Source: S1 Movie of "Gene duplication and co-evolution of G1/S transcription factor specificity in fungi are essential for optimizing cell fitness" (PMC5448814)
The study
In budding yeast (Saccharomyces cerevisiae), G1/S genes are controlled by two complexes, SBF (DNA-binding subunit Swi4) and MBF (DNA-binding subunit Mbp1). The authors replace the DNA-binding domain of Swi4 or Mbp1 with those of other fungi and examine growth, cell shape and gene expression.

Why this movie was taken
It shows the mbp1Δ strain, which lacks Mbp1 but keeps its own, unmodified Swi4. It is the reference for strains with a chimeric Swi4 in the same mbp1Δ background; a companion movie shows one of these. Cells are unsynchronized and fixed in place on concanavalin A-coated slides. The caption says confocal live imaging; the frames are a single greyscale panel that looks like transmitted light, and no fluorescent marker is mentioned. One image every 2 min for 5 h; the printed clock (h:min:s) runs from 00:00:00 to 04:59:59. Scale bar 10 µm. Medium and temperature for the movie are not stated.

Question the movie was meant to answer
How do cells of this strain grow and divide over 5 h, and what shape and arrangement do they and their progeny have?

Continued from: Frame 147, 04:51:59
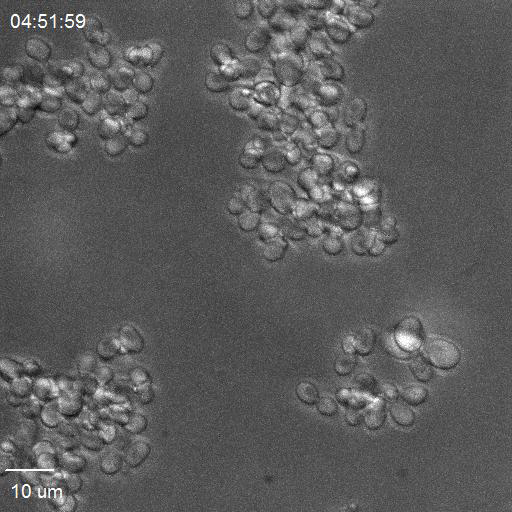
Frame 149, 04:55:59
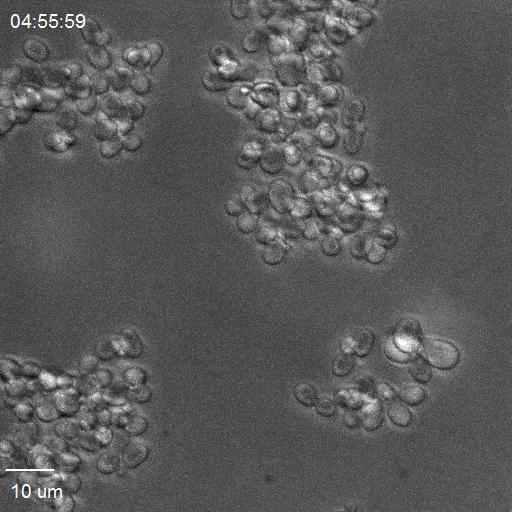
No bud can be shown to enlarge in these 4 min, and the visible changes are mostly cells tipping and shifting in depth. In the central mass, the lobe that had appeared on an edge cell is no longer distinct by 4 h 54 min. A bud would not be lost that fast, so this supports a body turning in and out of view. Nearby, cells restack, a round cell at the outer edge stands clearer, and two flanking ovoid cells blur, probably by leaving focus.

One possible Start event is a small projection, about 1-1.5 µm wide, at the junction of the large ovoid cell and its rounder neighbour at the tight cluster's lower edge. It is visible by 4 h 54 min and persists, but needs longer to tell a bud from a hidden edge.

The rounded outline beneath the bright-topped cell sharpens into a body about 6 µm wide, confirming an extra cell at the pear-shaped cell's contact. The shed cell and its bud remain joined near 4 µm. No elongated buds appear.

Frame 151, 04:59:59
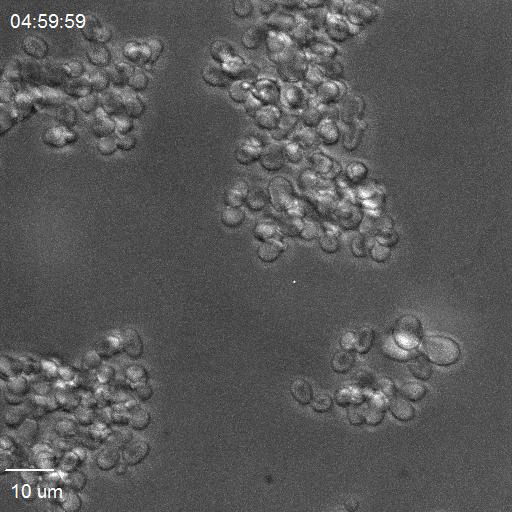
The projection at the tight cluster's lower edge is now probably a young bud. It stays at the junction of the same two cells through the whole interval and looks rounder and nearer 2 µm wide, as expected if a cell there has passed Start and is directing growth outward. Which neighbour bears it is unclear, and focus may add to the apparent gain.

Other changes are mechanical. Cells in the tight cluster and central mass shift and restack within 2 min, opening a gap at the central mass's edge. The shed cell and its bud move together, still joined near 4 µm, so their division remains unjudged. The pear-shaped cell keeps its contact.

Over 5 h, native Swi4 without Mbp1 has supported repeated budding and at least some cell separation, giving crowded, multilayered groups of mostly round to ovoid progeny with no evident elongated buds. Without countable lineages or a wild type here, cycle length and subtle defects remain open.

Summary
Budding yeast commit to division at Start, when SBF and MBF switch on the G1/S genes. In other work, Swi4 drives the cyclins CLN1 and CLN2, G1 Cln-Cdk1 then directs growth into a bud, and loss of Mbp1 leaves MBF targets constitutively high rather than silent [PMC3617184]. Here, cells with native Swi4 but no Mbp1 budded for 5 h. At 0:00 a chain cell carried a 1 µm bud, which reached 4-5 µm by 0:38 while its mother barely changed. Another bud arose at their junction near 1:24, and budding was staggered across the colony by 2:22. An unbudded cell left the chain at 3:10, showed a bud tip by 3:28 and carried a bud of about 3.5 µm by 4:06. A cell shed by the lower-right group at 4:06 also grew a rounded bud, near 4 µm at the end. Crowded groups became multilayered, and from about 3:00 they often folded and unfolded abruptly. These steps involved single groups while others moved little, so weak contacts and local fluid movement are likelier causes than growth or a stage shift.

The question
Partly answered. Cells of this strain bud repeatedly, at least some separate, and their progeny are mostly round to ovoid, about 4-5 µm, in loose, stacked clumps without evident elongated buds. The companion movie of a chimeric-Swi4 strain shows many long, narrow cells at similar magnification, so elongated buds would have been recognizable here. Bud growth is clearest from 0:00 to 0:38 in the chain, 1:56 to 2:22 on a cell beside the tight cluster, and 3:28 to 4:06 in the isolated cell; separation at 3:10 and 4:06; shape and arrangement at 4:34 and 4:59:59. The 85 min between chain-cell buds is one tentative interval, because the second bud's mother is not certain. Stacking prevents counting or lineage tracing, nuclei and septa are invisible, and no wild type is available, so growth rate and subtle defects remain unresolved.

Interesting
1. The lower-right group holds a pear-shaped cell of about 8-9 µm, far larger than nearby progeny. It can be followed from about 1:26, when it was a bright-topped body about 6 µm long at the site of the bud that emerged by 0:12, and it was about 8 µm long by 3:14. It is therefore probably a young cell, not the initial partner or an old mother. No bud could be assigned to it, so delayed Start is possible, but hidden buds or chance irregularity are too. Whi5-GFP with bud-scar staining, compared with wild type, would separate these.

2. The shed cell's bud grew only slightly after 4:28 and held near 3.5 by 4.5 µm from about 4:38, still joined to a mother of only 4 by 5 µm. It could be in mitosis, or already divided but attached; a bud this close to its mother's size need not signal a defect. Histone and Myo1 markers would time mitosis and cytokinesis.

3. Several buds emerged beside existing cell junctions, suggesting axial budding and helping explain clumping. The positions are fairly clear, the pattern uncertain without ploidy or lineage. Strain background could also matter: in another yeast strain, Amn1 lowers Ace2 and leaves haploids clumped by unbroken septa [PMC6181423]. Bud-scar staining, a bud3Δ comparison, AMN1 genotype and Ace2 loss or chitinase treatment would test site choice and the role of septa.

